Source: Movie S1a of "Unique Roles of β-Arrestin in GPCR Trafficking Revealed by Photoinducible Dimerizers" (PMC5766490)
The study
The authors use a pair of plant-derived proteins, CRY and CIB, that bind each other under blue light and separate in the dark, to control when β-arrestin binds the β2-adrenergic receptor (ADRB2) in living cultured cells, and test what this does to the receptor.

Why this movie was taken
It is part of the basic test of the light system. HEK293 cells stably express ADRB2 fused to a SNAP-tag and CIB, and β-arrestin 2 fused to mCherry and CRY. Only the receptor is shown here (red), labelled through its SNAP-tag with SNAP-Surface Alexa Fluor 647 before imaging; the β-arrestin channel is not shown. No receptor ligand is described for this experiment. Single panel, confocal fluorescence microscopy, one image per minute. The printed clock runs from -5 to 30 min; the cells are stimulated with 440-nm laser light for 30 min, presumably starting at 0. Scale bar 20 µm.

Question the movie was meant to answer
Does the distribution of the receptor in the cells change during blue light, and if so, when and where?

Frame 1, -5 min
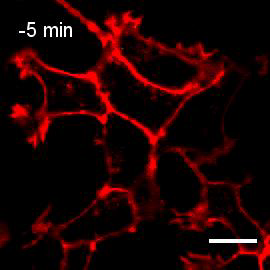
These HEK293 cells carry the β2-adrenergic receptor, a seven-pass membrane protein that normally senses adrenaline and activates Gs to raise cAMP. In other work, agonist-bound receptor is phosphorylated by GRKs on its tail and then recruits β-arrestin, which blocks further G-protein coupling and links the receptor to clathrin and AP2 for endocytosis. Here CIB on the receptor and CRY on β-arrestin 2 should let blue light bring the two together without ligand, testing whether β-arrestin binding alone is enough to move the receptor inside.

Before stimulation, the cells hold nearly all their labelled receptor at the plasma membrane: continuous outlines surround dark interiors. Contacts between neighbours are often brightest, probably because two receptor-bearing membranes lie side by side, while spiky protrusions and ruffles at free edges carry receptor too. Some outlines are much fainter, perhaps from lower expression or a different membrane angle in the optical section.

A few cells contain dim internal spots, which may be slow constitutive endocytosis or membrane folds crossing the focal plane. Because SNAP-Surface dye does not cross membranes, it marks receptors that were at the surface during labelling, so new bright puncta inside the cells would most likely report internalization rather than newly made receptor.

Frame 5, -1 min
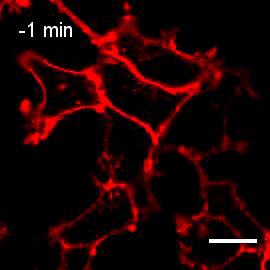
In the four dark minutes the receptor stays at the plasma membrane while the membrane itself keeps moving. At free edges, ruffles fold and retract within a minute: the leftmost cell loses the spikes at its upper corner, leaving a smooth rounded edge, and reshapes the ruffles at its lower corner. Actin assembly and contraction probably drive this, carrying receptor along passively. Contacts between neighbours hold their position much better, probably because adhesion steadies both membranes.

The few internal spots flicker without accumulating. One in the leftmost cell is visible throughout but changes brightness, so it is probably an endosome or membrane fold drifting through the focal plane, and any constitutive uptake is too slow to build a visible pool here.

This baseline gives no sign that the CRY and CIB fusions drive internalization in the dark. Ruffle changes alone should therefore not count as a light response; a lasting increase in internal puncta across several cells would.

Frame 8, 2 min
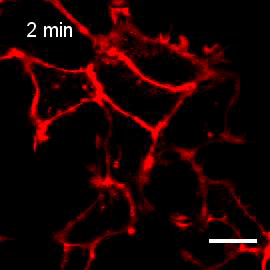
Β-Arrestin has very probably reached the receptor already, yet nearly all labelled receptor is still at the plasma membrane, with outlines and contacts as continuous as in the dark. In the companion movie of these same cells (S1b), β-arrestin is still cytosolic at 0 min, shifts toward the membrane by 1 min and has lost about 40% of its cytosolic signal by 2 min, so the light starts acting just after 0. In other cells one light pulse moved CRY2 onto CIB1-bearing membrane within 2 s (PMC5601944). Uptake should lag, since clathrin-coated pits take tens of seconds (about 33 s in one cell line, PMC6057269) and vesicles must then accumulate to become visible.

The leftmost cell has small spots just inside its contact with the neighbour from 1 min, and others along its lower edge at 2 min; a few other cells hold isolated spots. These could be the first endocytic vesicles, but they are few and barely exceed the dark flicker.

The same cell extends its upper corner into a long process and pushes its free side outward, probably through actin-driven protrusion. Similar remodelling preceded the light, so it is not evidence of a β-arrestin response.

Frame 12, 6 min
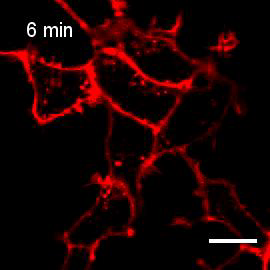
The receptor is now probably being internalized: internal puncta persist and multiply in several cells from about 3 min, exceeding the dark flicker. In the central cell they gather beneath its upper contact, with more by 6 min. The leftmost cell keeps a cluster beside its neighbour contact throughout and gains scattered spots deeper inside, and the upper cell shows a group by 6 min. This makes the sparse spots at 2 min more likely to have been early vesicles.

This timing fits β-arrestin bringing receptors to clathrin and AP2, with vesicles then fusing into early endosomes large enough to resolve; neither step is shown. Puncta near the membrane suggest recent uptake, although folds beside contacts could account for some.

Most receptor remains at the surface, and fainter cells show few puncta, perhaps from lower expression. The leftmost cell also withdraws its lower-corner ruffles while small bumps form along its edges, which resembles the dark remodelling.

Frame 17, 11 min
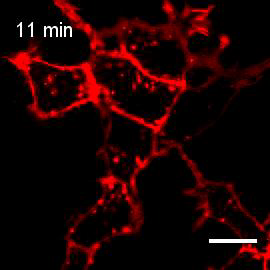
Internalization is now clear and spreading: the receptor collects in more and brighter puncta in most of the well-labelled cells. In the central cell, puncta lie mainly beneath the upper contact until about 8 min, then also appear near its other contacts and deeper inside by 9 to 11 min. The lower cell gathers a cluster at its upper end from 7 min, and spots reach further into it by 9 min. Some fainter cells gain a few, so weak labelling delays or hides the response rather than abolishing it.

In the companion two-colour movie of these cells (S1c), most of these puncta also carry β-arrestin, which supports β-arrestin taking the receptor in and staying with it. In the leftmost cell, many fine spots at 7 to 8 min look like fewer, larger ones by 11 min, but S1c still resolves many small puncta there, so focus and blur explain this better than endosome fusion. The large puncta-free areas are mostly nuclei, which exclude β-arrestin in S1c.

Contacts remain bright, so much of the receptor is still at the surface; uptake is partial, or recycling returns some. The leftmost cell retracts its long process into a ruffled knob, again resembling dark remodelling.

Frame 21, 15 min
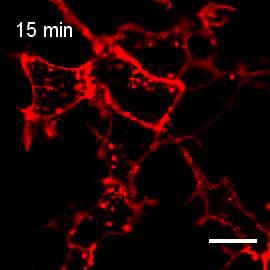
The receptor keeps accumulating inside the cells, now mostly as larger, brighter endosomes in cells that had already responded. In the lower cell, puncta crowd its upper end, and bright ones also lie well inside the cell at 14 to 15 min. Its neighbour, between it and the central cell, gains several distinct spots from 12 min. Continuing delivery of vesicles to early endosomes, with some fusion, would explain this, though neither is resolved; in other cells internalized ADRB2 sits largely in EEA1-positive early endosomes (PMC3924264).

In the central cell, a dense cluster stays beneath the upper contact, so many endosomes probably remain in the peripheral cytoplasm rather than moving steadily inward. The leftmost cell's mid-cell spots change pattern from minute to minute, more likely because endosomes cross the focal plane than because they fuse or split.

Contacts remain bright, so internalization is still partial, although saturated signal could hide modest loss. The leftmost cell also rebuilds lower-corner protrusions from 12 min, continuing the light-independent remodelling.

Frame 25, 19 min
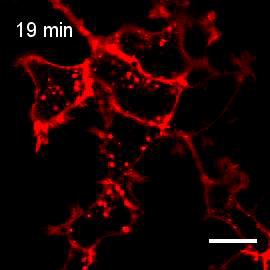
Internalized receptor is now being held and redistributed in endosomes more than it is visibly increasing. In the central cell, the tight cluster beneath the upper contact loosens by 18 to 19 min into separate puncta, some farther from the membrane, suggesting that endosomes there are spreading into the cytoplasm. The same cell also shows distinct puncta just inside its lower corner contact at 18 and 19 min, probably endosomes from uptake nearby or drifting into focus. The leftmost cell keeps large endosomes beside its neighbour contact throughout, while its mid-cell spots give way to blurred structures at 17 min and return as a distinct group by 19 min, more likely through focal movement than fresh uptake.

The cell between the central and lower cells retains many bright puncta while its outline becomes faint and broken. This could reflect local surface depletion, but a change in membrane angle is equally possible. Elsewhere contacts stay bright. After agonist, ADRB2 normally sheds β-arrestin soon after uptake and recycles, whereas receptors that keep it bound stay inside longer (PMC10586804). The companion movie (S1c) shows β-arrestin still on these puncta, so recycling may be slower than usual.

The leftmost cell collapses its lower spikes into a knob, then extends a spike again, continuing the light-independent remodelling.

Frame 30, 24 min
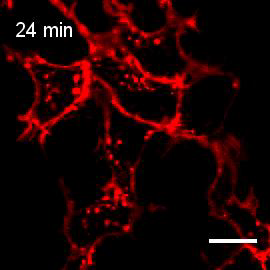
The cells now hold a fairly steady internal pool of receptor under continued light, as expected if further uptake is slow or offset by return to the surface, though the movie cannot track those fluxes. The leftmost cell keeps a row of large endosomes beside its neighbour contact throughout, while its mid-cell puncta only rearrange. In the lower cell, puncta spread through more of the cytoplasm from 22 min. The upper cell keeps several endosomes beneath its outer border, and the central cell keeps puncta at its lower corner contact from 20 to 23 min as well as beneath the upper one; at 24 min the corner puncta blur into the contact.

The faint cell beside the central cell now responds visibly: a bright spot appears at its outer corner at 20 min and persists to 24 min. The companion movie (S1c) shows β-arrestin there too, so this is probably an endosome or receptor cluster held at the cell edge.

The cell between the central and lower cells regains more continuous edges by 24 min, which weakens my suggestion of surface depletion there and favours a shift in membrane angle or focus. The central cell's upper contact becomes beaded at one end, probably for similar reasons.

The leftmost cell turns its lower knob into looped ruffles, then branched spikes, continuing the light-independent remodelling.

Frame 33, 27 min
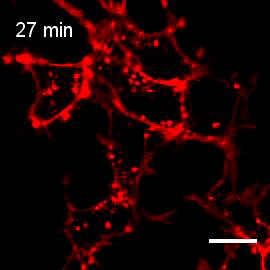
The cells still hold a substantial endosomal pool of receptor, and the central cell keeps it at two sites. Puncta remain beneath its upper contact, and those just inside its lower corner contact, seen since 18 min, are sharp again and clustered from 25 to 27 min. They may mark continuing local uptake or endosomes retained near the contact.

The faint cell beside it gains an internal spot, dim at 26 min and bright at 27 min, while the bright spot at its outer corner persists. The companion movie (S1c) shows β-arrestin on both, so this cell probably does internalize receptor, late and in small amounts. It has plenty of β-arrestin there but little labelled receptor, which suggests that receptor level limits what can be seen.

The leftmost cell keeps its contact-side and mid-cell endosomes, supporting a retained pool. The lower cell shows fewer deep puncta as a continuous upper border emerges by 26 to 27 min, but two or three bright ones persist and carry β-arrestin in S1c, so they are real endosomes rather than membrane seen obliquely. Loss through recycling or degradation cannot be inferred.

The leftmost cell withdraws its lower spikes to a rounded corner, gathers a new ruffle into a knob, and thickens its upper process, more of the light-independent remodelling.

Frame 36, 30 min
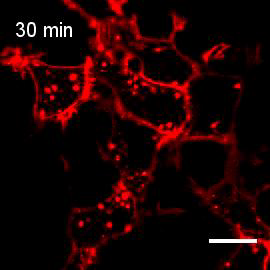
At the end of the light period, the cells keep receptor both in endosomes and at the surface, so β-arrestin recruitment has probably shifted only part of the pool inward. The central cell retains puncta beneath its upper contact and at its lower corner. The faint cell keeps its outer-corner spot and its internal spot, which changes brightness and shape from 28 to 30 min, so it is probably an endosome moving through focus. Distinct round puncta remain at the lower cell's upper end. β-Arrestin still marks these bodies in the companion movie (S1c), so under light the pair apparently stays together after uptake.

In the leftmost cell, mid-cell endosomes draw into one blob by 29 min, then appear as three separate bodies at 30 min. This suggests transient clustering or overlap rather than stable fusion.

The central cell's upper contact forms a wide membrane loop from 28 min, about 6 µm across at 30 min and too large for a typical early endosome. Its interior lacks β-arrestin although the nearby cytosol has it, so a fluid-filled gap or vacuole between the cells is likelier than a bleb. The leftmost cell fans out new spikes along its lower edge by 29 min, again resembling dark remodelling.

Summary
ADRB2 normally binds adrenaline, and in other work the agonist-bound, phosphorylated receptor recruits β-arrestin, which links it to clathrin and AP2 for endocytosis (PMC5399295). Here, blue light should pair CRY on β-arrestin 2 with CIB on the receptor, with no ligand described.

From -5 to 0 min the cells kept nearly all labelled receptor at the plasma membrane, with a few flickering internal spots. A few small spots appeared at 1 to 2 min, while the outlines looked unchanged. Puncta persisted and multiplied from about 3 min, were clear in several cells by 6 min, and by 11 min were present in most well-labelled cells. The cells held larger, brighter endosome-like bodies by 15 min. The rise then slowed, and the internal pool mostly persisted and rearranged; the central cell held a second group of puncta at its lower corner contact from about 18 min. At 30 min contacts still carried bright receptor, so internalization was partial. Cell edges ruffled throughout, including in the dark, so that motion is not evidence of a light response.

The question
Yes: after light onset, surface-labelled receptor moves from an almost purely plasma-membrane distribution into internal puncta. Compare -5 and 0 min with 15, 24 and 30 min; the first spots come at 1 to 2 min and a lasting increase from about 3 min. Puncta gather first near the membrane, especially beneath cell contacts, then also appear deeper in the cytoplasm, while much receptor stays at the surface.

The movie answers when and where clearly, but the cause only partly. Companion movies of the same cells (S1b, S1c) help: β-arrestin moves from cytosol to membrane by 1 min, before most puncta form, then marks most of them to 30 min. Receptor spots coinciding with β-arrestin spots rise from 2 to 7 per frame in the dark to about 50 by 14 min. Still, the puncta have no endosome marker, and no illuminated cells lacking CRY or CIB appear. CRY2 also clusters with itself once on a membrane (PMC5601944), which could aid uptake. Focus shifts, membrane remodelling and saturated contacts prevent me from measuring surface loss or recycling.

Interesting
1. The central cell concentrates puncta beneath its upper contact by 15 min and still at 30 min, with a second group at its lower corner contact from about 18 min. Contacts may favour uptake or retain endosomes, or simply supply more receptor. Moderately sure of the pattern, unsure of the cause. Test: 3D imaging with clathrin and Rab5 markers, normalised to local surface receptor.

2. The internal pool rises fast to about 14 min, then only slowly; the punctate signal gains roughly a fifth between 14-18 and 28-30 min. Cytosolic β-arrestin has fallen by about half by 6 min and then changes little, so its supply could limit uptake, or recycling could offset it. ADRB2 normally sheds β-arrestin soon after uptake (PMC10586804), but here light seems to hold the pair together on endosomes, which might slow recycling. Low confidence in the cause. Test: measure surface receptor with a cleavable SNAP dye, block recycling, and vary β-arrestin expression.

3. Faintly outlined cells form few puncta. The faint cell beside the central cell shows a bright outer-corner spot only from 20 min and a clear internal one from 27 min. It has ample β-arrestin in S1b, but its cytosolic β-arrestin falls only about 20%, against about 55% in the central cell. Receptor level is therefore a likelier limit than β-arrestin supply, or small endosomes may escape detection. Fairly sure of the variation. Test: relate each cell's uptake to both fluorescence levels.

